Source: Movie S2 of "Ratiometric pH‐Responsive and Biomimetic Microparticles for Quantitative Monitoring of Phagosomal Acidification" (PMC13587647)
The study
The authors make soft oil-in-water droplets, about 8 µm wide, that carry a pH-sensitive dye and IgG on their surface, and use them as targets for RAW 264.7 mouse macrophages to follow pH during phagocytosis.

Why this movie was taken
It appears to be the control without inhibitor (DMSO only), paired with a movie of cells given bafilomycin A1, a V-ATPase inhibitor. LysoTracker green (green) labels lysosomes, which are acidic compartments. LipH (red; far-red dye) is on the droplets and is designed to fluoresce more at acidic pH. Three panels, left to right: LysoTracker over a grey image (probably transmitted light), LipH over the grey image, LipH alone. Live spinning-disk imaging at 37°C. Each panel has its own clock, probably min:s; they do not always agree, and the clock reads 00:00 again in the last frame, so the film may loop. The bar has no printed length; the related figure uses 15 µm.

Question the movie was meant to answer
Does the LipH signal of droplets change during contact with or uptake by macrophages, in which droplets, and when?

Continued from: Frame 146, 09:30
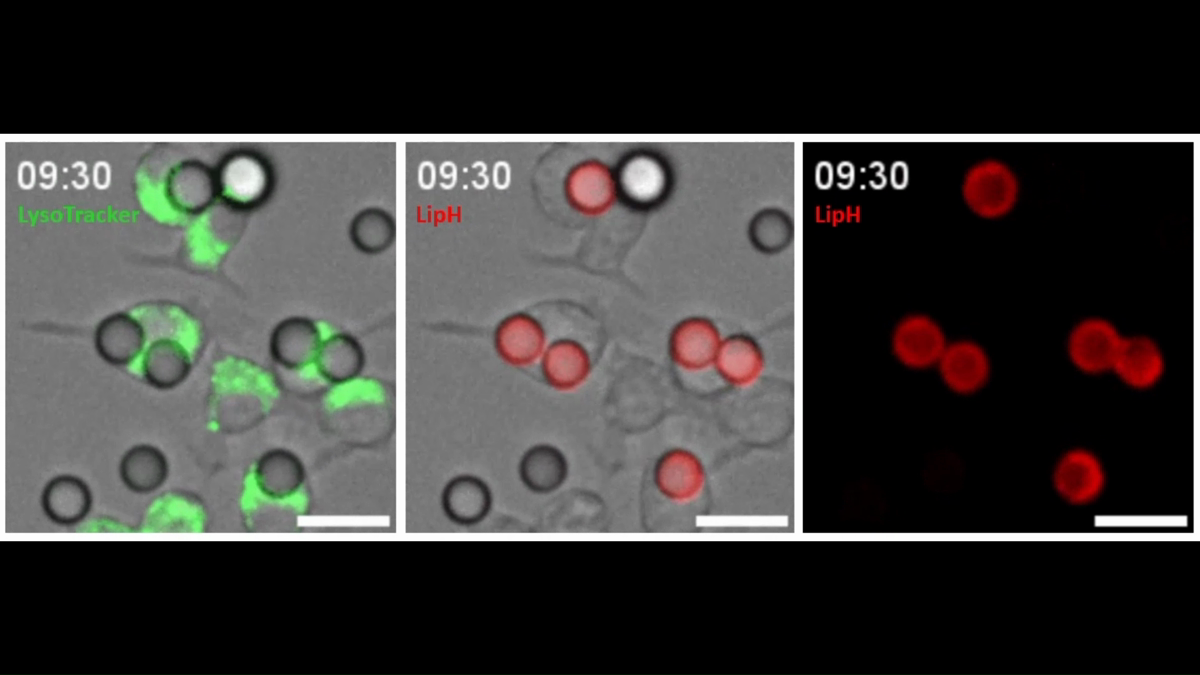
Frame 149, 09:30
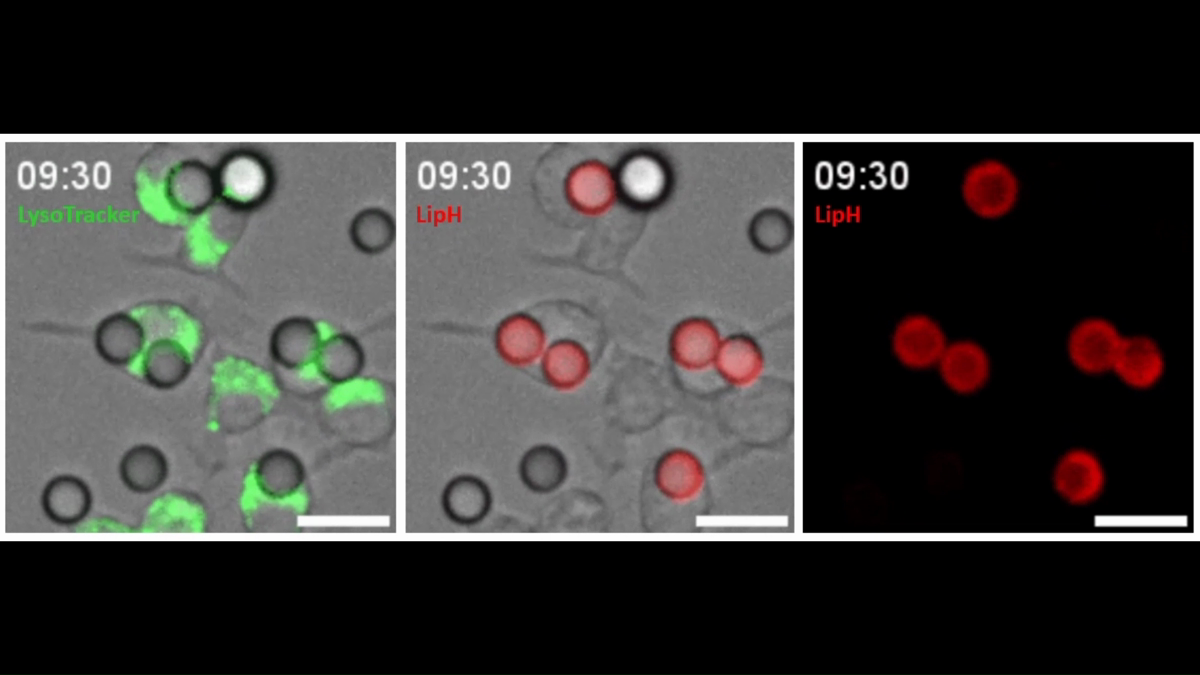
The macrophages show no new activity here: every cell, lysosome cluster and droplet keeps its position and the clock stays at 09:30, so this is the same moment held on screen. It adds no evidence that the phagosomes keep their acidity or that uptake of the large droplet has stalled.

The held moment does show where the population stands. Six droplets associated with macrophages carry strong LipH, and two of them made a clear, gradual dim-to-bright switch on film: the newer one in the left macrophage, over about 2 min to match its neighbour, and the uppermost one, over about 6 min. Both changed height during part of their rise, but each kept brightening after its transmitted-light appearance had settled, so they are the best evidence for phagosomes acidifying. The small right-hand droplet first appeared abruptly while its focus was changing, so its timing is less certain. The large droplet touching two lysosome-rich cells is still nearly dark in LipH, like the free droplets, which fits contact without sealing, although its different height could hide some signal.

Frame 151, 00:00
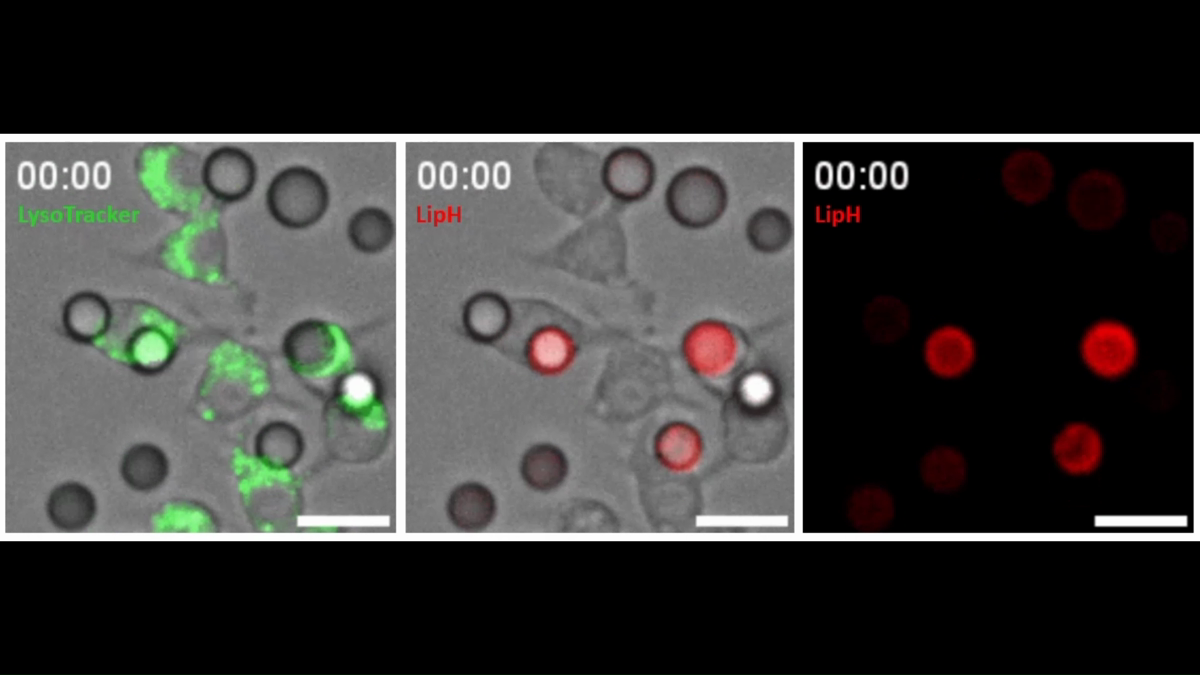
The macrophages have not released or neutralised their prey: the clock is back at 00:00 and every cell is in its starting position, so the film has looped. Seeing start and end side by side shows the net result. Strongly LipH-bright droplets rise from three to six, and each new one lies with a macrophage: the second in the left cell, the uppermost, and the small one now lying with the older droplet in the right-hand cell. All three ended several times brighter than any free droplet ever was, so focus alone is unlikely to explain them, although the small one's timing remains ambiguous.

The comparison also shows a general decline. The older right-hand droplet ends about 30% dimmer than it began, and the free droplets lose most of their faint signal. Photobleaching or dye loss probably contributes, although focus or pH shifts could too, and a display cut-off may exaggerate the loss on faint droplets. The lower macrophage's droplet, brighter at the end than at the start, rose against this decline, as did the new ones, which supports acidification, but LipH intensity alone cannot show that older phagosomes held constant pH.

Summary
RAW 264.7 macrophages grip IgG-coated droplets, probably through Fcγ receptors, and engulf them. In macrophages generally, a sealed phagosome acidifies as V-ATPase pumps in protons and it fuses with endosomes and lysosomes. Here, three cell-associated droplets were LipH-bright at 00:00, probably in phagosomes formed before filming; the lower one still brightened by about 45% until 04:15. The left macrophage drew a second, dim droplet inward. Its LipH rose from just before 01:00, nearly matched its older neighbour by 02:45 and levelled off around 04:00. The uppermost macrophage's droplet began rising about 01:45, as it was pulled back toward the cell, and climbed steadily to the others' level by 07:00–08:00. The right macrophage drew in a small droplet whose LipH appeared abruptly at 01:30–01:45 and kept rising unevenly while its height changed. LysoTracker-labelled lysosomes gathered beside droplets without clearly encircling them. By 07:00, another macrophage reached a large droplet with a lysosome-filled arm and had moved against it by 09:30, yet that droplet stayed nearly dark. Bright and free droplets all dimmed late on, probably partly by bleaching. The film then looped.

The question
Yes for LipH, less surely for pH. LipH rises in some macrophage-associated droplets, and contact alone is not enough. The clearest cases are the left cell's second droplet (rise 01:00–04:00) and the uppermost one (01:45–08:00); the small right droplet ends equally bright but its onset is confounded by focus. Free droplets stay faint and fade, so a general rise in illumination cannot explain the gains, and the new droplets end several times brighter than any free one. The large droplet stays dark despite cell contact. Acidification after sealing is the likeliest cause, but closure is not visible, height changes also affect the signal, and no reference-dye channel is shown to give pH. In the companion bafilomycin movie, LysoTracker looks diffuse and a droplet drawn onto a macrophage only flickers in LipH without a sustained rise. This supports V-ATPase dependence, but that movie shows few cells and may be displayed on a different scale.

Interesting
First, phagosomes may acidify at different speeds: the left cell's second droplet took about 2 min to match its neighbour, the uppermost about 6 min. A single droplet in the companion uptake movie rose over about 2.5 min. Slow sealing or different pump recruitment could explain the spread. Confidence is moderate, given the height shifts. Ratiometric z-stacks with a membrane marker and an outside-only quencher would separate closure from acidification.

Second, the left cell's droplet brightened while lysosomes touched mainly its inner side. Early acidification may therefore need little lysosome fusion. In epithelial cells, phagosomes acidified within minutes, well before fusing with lysosomes [PMC2699028], whereas a review of phagosomes holds that most V-ATPase arrives with lysosome fusion [PMC7829662]. Confidence is low to moderate, because one plane misses contacts and LysoTracker shows acidity, not fusion. Imaging tagged V-ATPase and LAMP1 together, with fusion blocked, would test it.

Third, two macrophages appear to share the large droplet and its attached partner, and the large one stays dark. Competition, size or the attachment could stall engulfment. I am fairly sure of the contact but unsure of the cause. Longer 3D actin imaging, comparing single and paired droplets of different sizes, would help.

